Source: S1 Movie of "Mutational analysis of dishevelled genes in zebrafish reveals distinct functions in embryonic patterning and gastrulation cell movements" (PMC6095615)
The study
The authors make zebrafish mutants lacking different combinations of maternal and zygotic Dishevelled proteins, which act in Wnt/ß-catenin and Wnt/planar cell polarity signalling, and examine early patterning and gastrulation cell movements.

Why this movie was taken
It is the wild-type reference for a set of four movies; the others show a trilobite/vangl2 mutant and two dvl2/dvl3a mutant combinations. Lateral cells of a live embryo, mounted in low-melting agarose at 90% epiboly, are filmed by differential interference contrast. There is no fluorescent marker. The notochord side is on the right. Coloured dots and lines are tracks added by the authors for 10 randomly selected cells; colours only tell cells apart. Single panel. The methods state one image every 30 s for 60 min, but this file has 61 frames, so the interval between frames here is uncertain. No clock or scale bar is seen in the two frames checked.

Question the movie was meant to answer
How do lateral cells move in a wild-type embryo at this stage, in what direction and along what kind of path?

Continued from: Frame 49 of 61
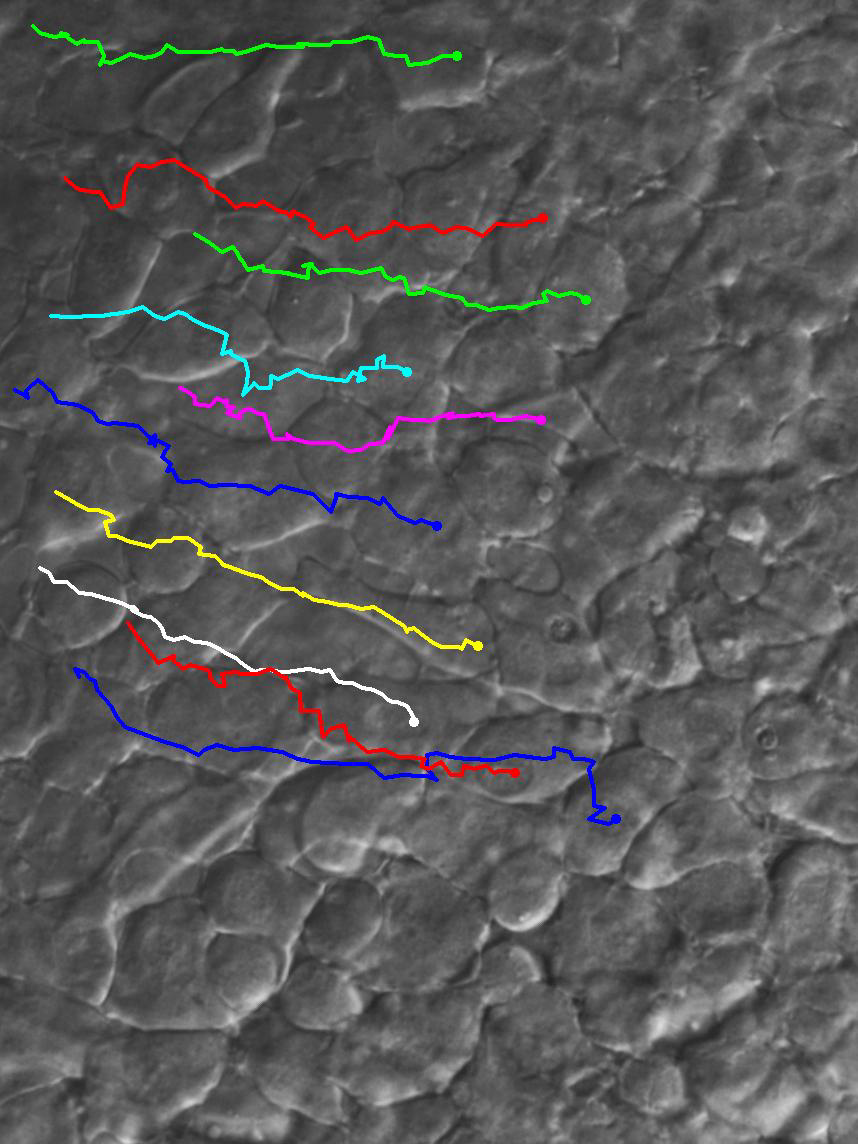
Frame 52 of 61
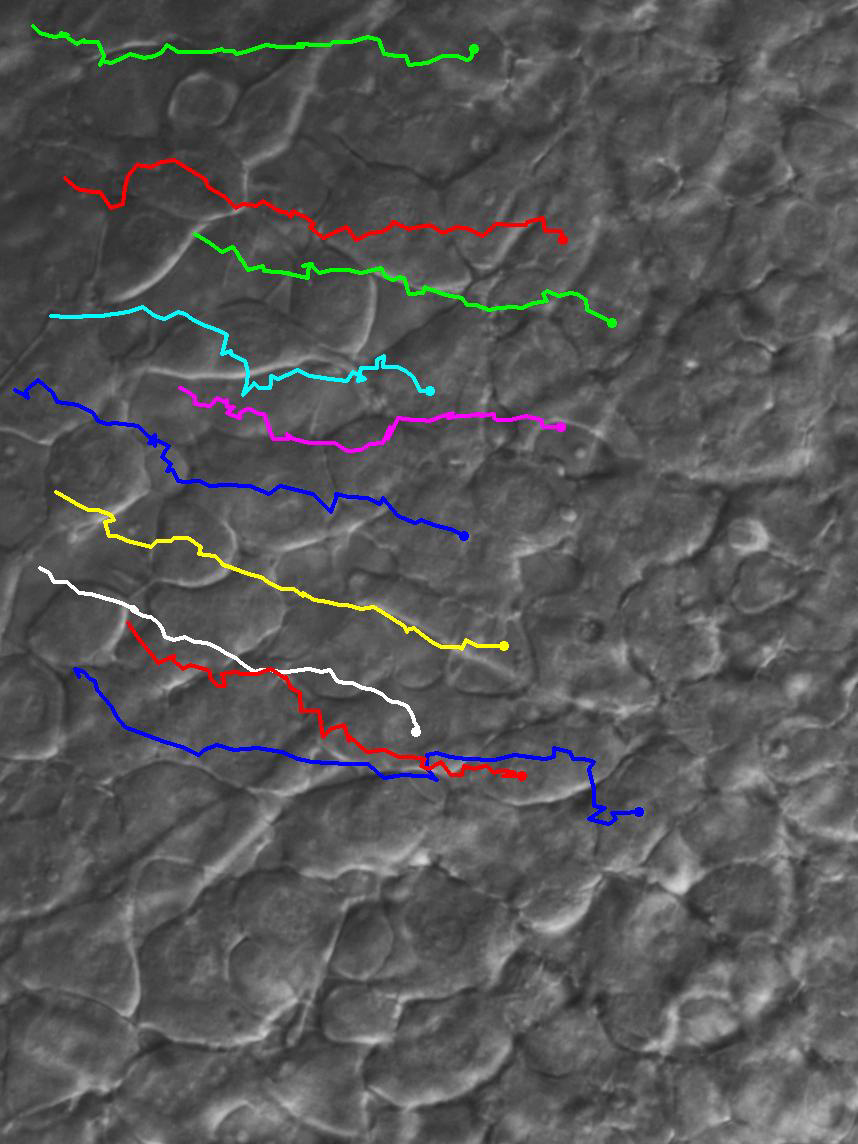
The lateral cells keep converging, but dorsal travel is uneven. All ten tracked cells end closer to the notochord. Two with adjacent paths nearly stall, each slipping back before a small recovery, while the former jogger beside them advances slightly faster than average. Two others turn opposite ways along the body axis at the last step. Traction and contacts probably still change cell by cell. Ahead of them, one cell carrying an inclusion outpaces the tracked average, another moves somewhat less and a third barely moves, while the untracked tissue as a whole travels slightly further than the tracked cells. Shared movement therefore dominates this advance, and local flow probably varies.

The round pair nearer the notochord changes shape: one cell becomes ruffled and irregular, the other broadens into a cup. They may be daughters spreading and rebuilding contacts after mitosis, though focus also shifts. One stalled cell keeps its mediolateral lens shape, so an elongated body does not guarantee fast travel.

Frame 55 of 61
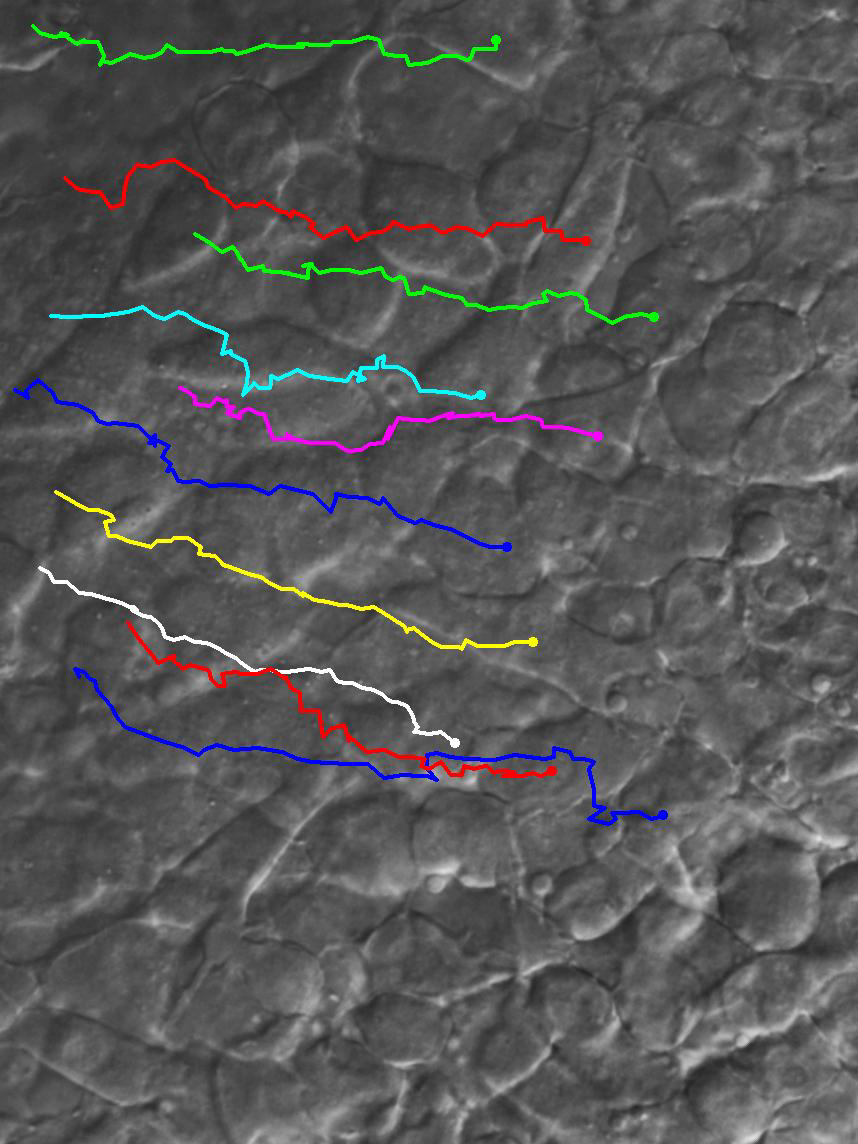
The lateral cells keep converging, now with fewer pauses. All ten tracked cells gain ground, and no tracked cell stalls over the whole interval. The pair that nearly stopped last time advances at every step, close to the average, so that pause was temporary too. Another cell leads at about one and a half times the average, fast at first and then slowing. The former jogger also slows at each step, and the two cells nearest one end of the axis stop gaining at the last step. Traction probably still cycles separately in each cell under a shared dorsal bias.

The overlying straight borders move at least as far as the average, so shared flow or drift still carries part of this advance, while some inclusions nearer the notochord lag.

A lens-shaped cell aligned mediolaterally now lies close to a long oblique one, so alignment remains partial, though focus has shifted. Nearer the notochord, a cell becomes sharply round, perhaps before mitosis or through focus; it has not divided.

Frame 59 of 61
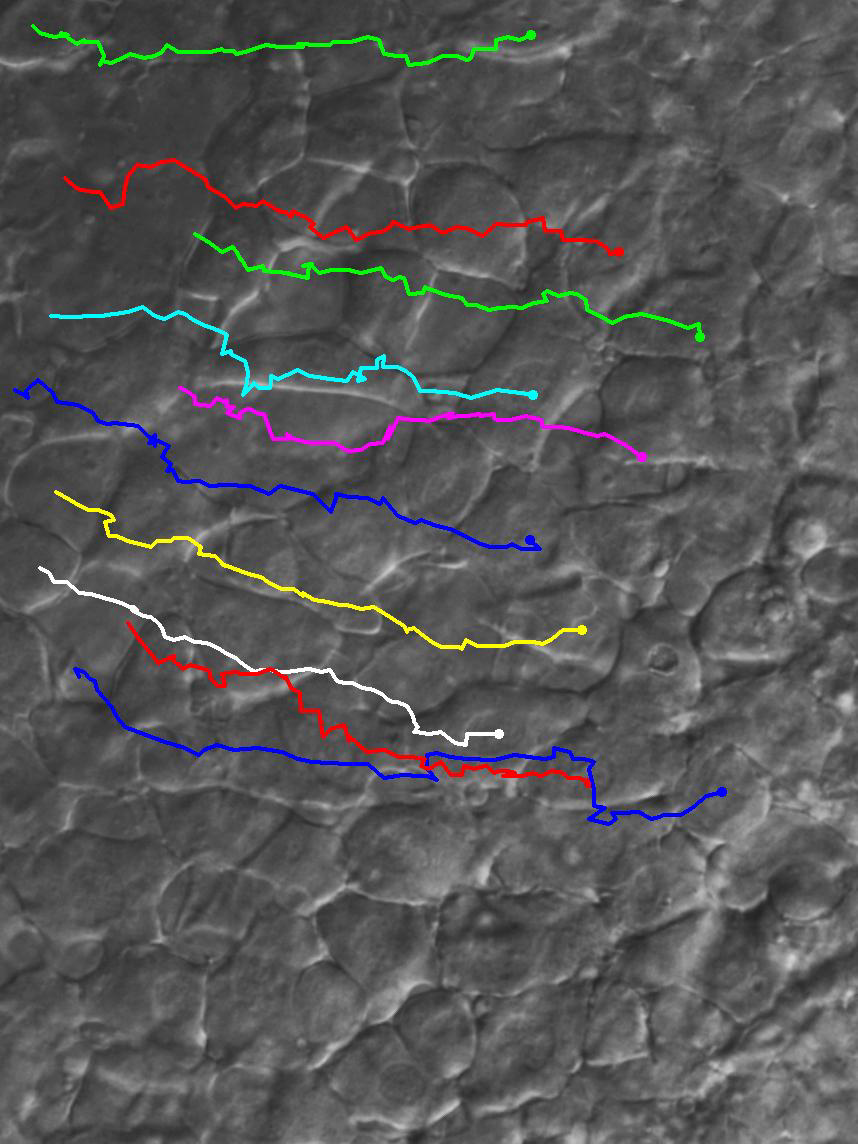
The lateral cells keep converging on the notochord near the end of the record. All ten tracked cells gain ground, led by the former jogger at about one and a half times the average; the slowest slips back at its last step. Over the whole movie, nine cells cover similar dorsal distances and the former jogger about a quarter more than average, so most fast and slow phases even out, as expected of intermittent traction under a shared bias.

The tracks also fan apart along the body axis, which uniform drift cannot produce. This fits tissue extension accompanying convergence, although in this interval several axial steps run the other way.

Nearer the notochord, a cell with an inclusion advances almost as far as the average, so shared flow persists. The sharply round cell shrinks in profile without daughters, weakening my mitosis guess. Many packed cells now look stretched mediolaterally, consistent with polarization, but a focal shift exposed them.

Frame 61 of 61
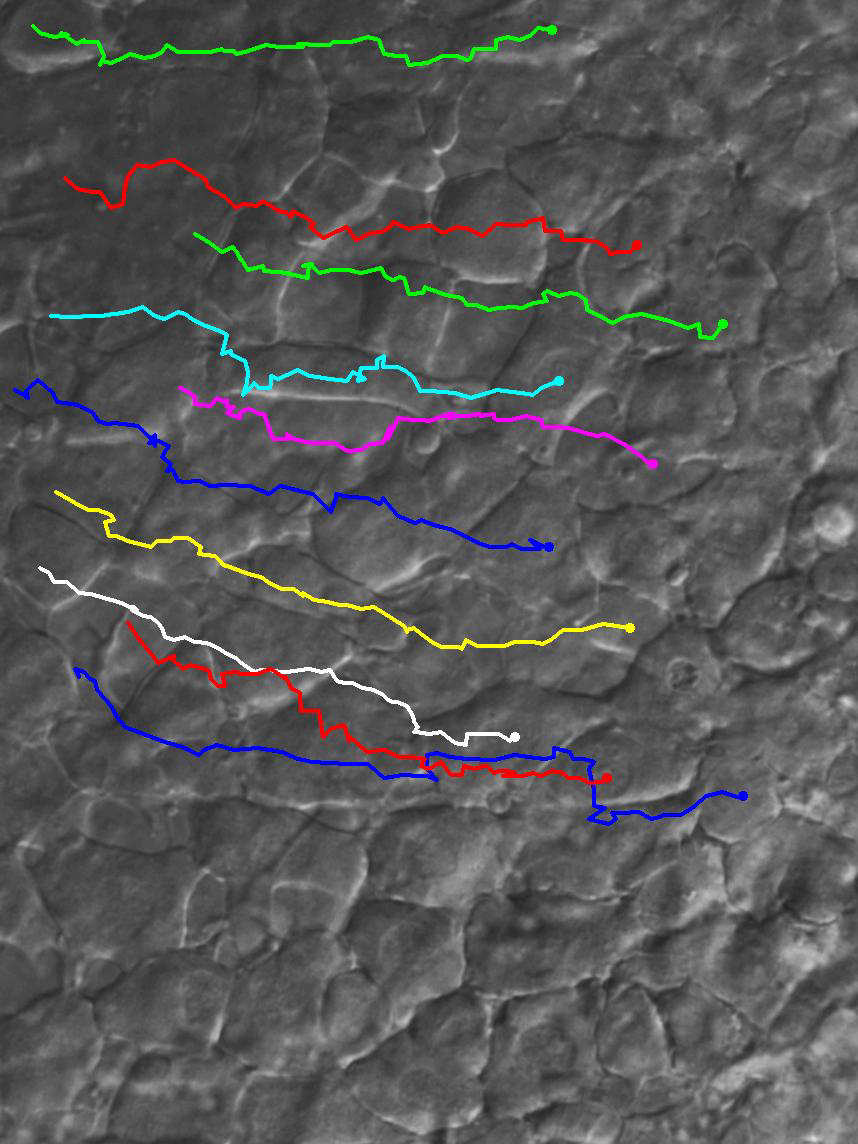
The lateral cells are still converging on the notochord as the record ends, and all ten tracked cells gain ground. The leader makes more than twice the average advance, but its marker shifts toward the cell's front margin, so its body moves less than its track implies. The slowest cell makes about half the average. A cell with an inclusion just ahead keeps pace dorsally but moves along the body axis opposite to several tracked cells, so simple drift does not explain every path.

Over the whole movie, each wild-type cell takes a jagged but persistent path, on average travelling about five times as far toward the notochord as along the axis, with only temporary stalls. The untracked tissue around them covers nearly nine-tenths of the same dorsal distance, so collective tissue movement or embryo drift carries most of the advance. Intermittent traction under a dorsal bias, probably aligned by Wnt/planar cell polarity, could add the individual differences. Dishevelled's part can be judged only against the mutants. Some packed cells look mediolaterally stretched and others polygonal, so alignment remains partial, within the limits of shifting focus.

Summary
Lateral cells of the wild-type gastrula converged on the notochord throughout the record (frames 1–61; about one minute per frame if it spans the stated 60 min, which is unconfirmed). In zebrafish generally, Wnt/planar cell polarity signalling aligns protrusions mediolaterally and makes this travel efficient; neither protein polarity nor cell layer is visible here. Cells began advancing by frame 3, and by frame 6 all ten tracked cells had moved dorsally. Each alternated fast phases with brief stalls: the former jogger overtook its neighbour by frame 19, stalled around frame 28 and recovered by frame 31. Traction and contacts probably rise and fall separately in each cell, on top of a much larger movement shared with untracked tissue. Paths slanted along the body axis early and ran more directly dorsally after about frame 31. Cells divided within the population around frames 6–8, at frame 32 and around frames 43–48. Mediolateral alignment stayed partial, and focal shifts limit any claim that it increased.

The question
Wild-type lateral cells move toward the notochord along jagged but persistent, roughly parallel paths. Between frames 1 and 61 every tracked cell travels dorsally, on average about five times as far as along the body axis, and its net displacement is about 80% of its path length; pauses or small reversals are temporary (frames 9, 28, 37, 52). The movie answers direction and path shape clearly. It answers only partly how much is active migration: untracked tissue covers nearly nine-tenths of the same dorsal distance, and no fixed reference separates tissue flow from embryo drift, whereas overtaking (frame 19) and unequal speeds require relative movement. Marker placement exaggerates some sharp turns (frame 46). True speed is not shown, nor is Dishevelled's role by this movie alone.

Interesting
1. The whole untracked field deforms: it lengthens along the axis by roughly 0.45% per frame, about a quarter over the movie, and narrows mediolaterally by roughly 0.3% per frame. The tracked group spreads by nearly a fifth along the axis (frames 1–61). Convergence and extension may thus proceed together in collectively moving tissue. In the companion vangl2 and dvl mutant movies, the field moves dorsally less than half as far per frame, lengthens less and shows no consistent narrowing. Confidence is moderate for wild type and low for the comparison: one embryo each, with equal scale and interval assumed and embryo curvature uncorrected. Tracking all labelled nuclei in 3D, drift-corrected, in several embryos would measure local strain.

2. The ratio of dorsal to axial travel in the tracks rises from about three in frames 1–31 to eight or nine in frames 31–61, with slightly greater dorsal speed. Untracked tissue also loses axial drift and gains a little dorsal speed, so changing background flow explains part of this; better cell polarization nearer the midline could explain the rest. The track change is clear, its cause uncertain. Imaging membrane protrusions against a drift reference, in wild-type and vangl2 mutants, would separate these.

3. At least eight cells divide within the converging population, six roughly along the axis (frames 6, 8, 32, 43, 47) and two nearer the mediolateral direction (frames 32, 48). Dorsal epiblast divisions are known to align with the animal-vegetal axis (PMC7335183), so layer may explain the mixture, or division may locally loosen contacts. Confidence is high for division, low for any orientation bias or effect. Layer-specific histone and membrane reporters, with mitosis blocked, would test it.

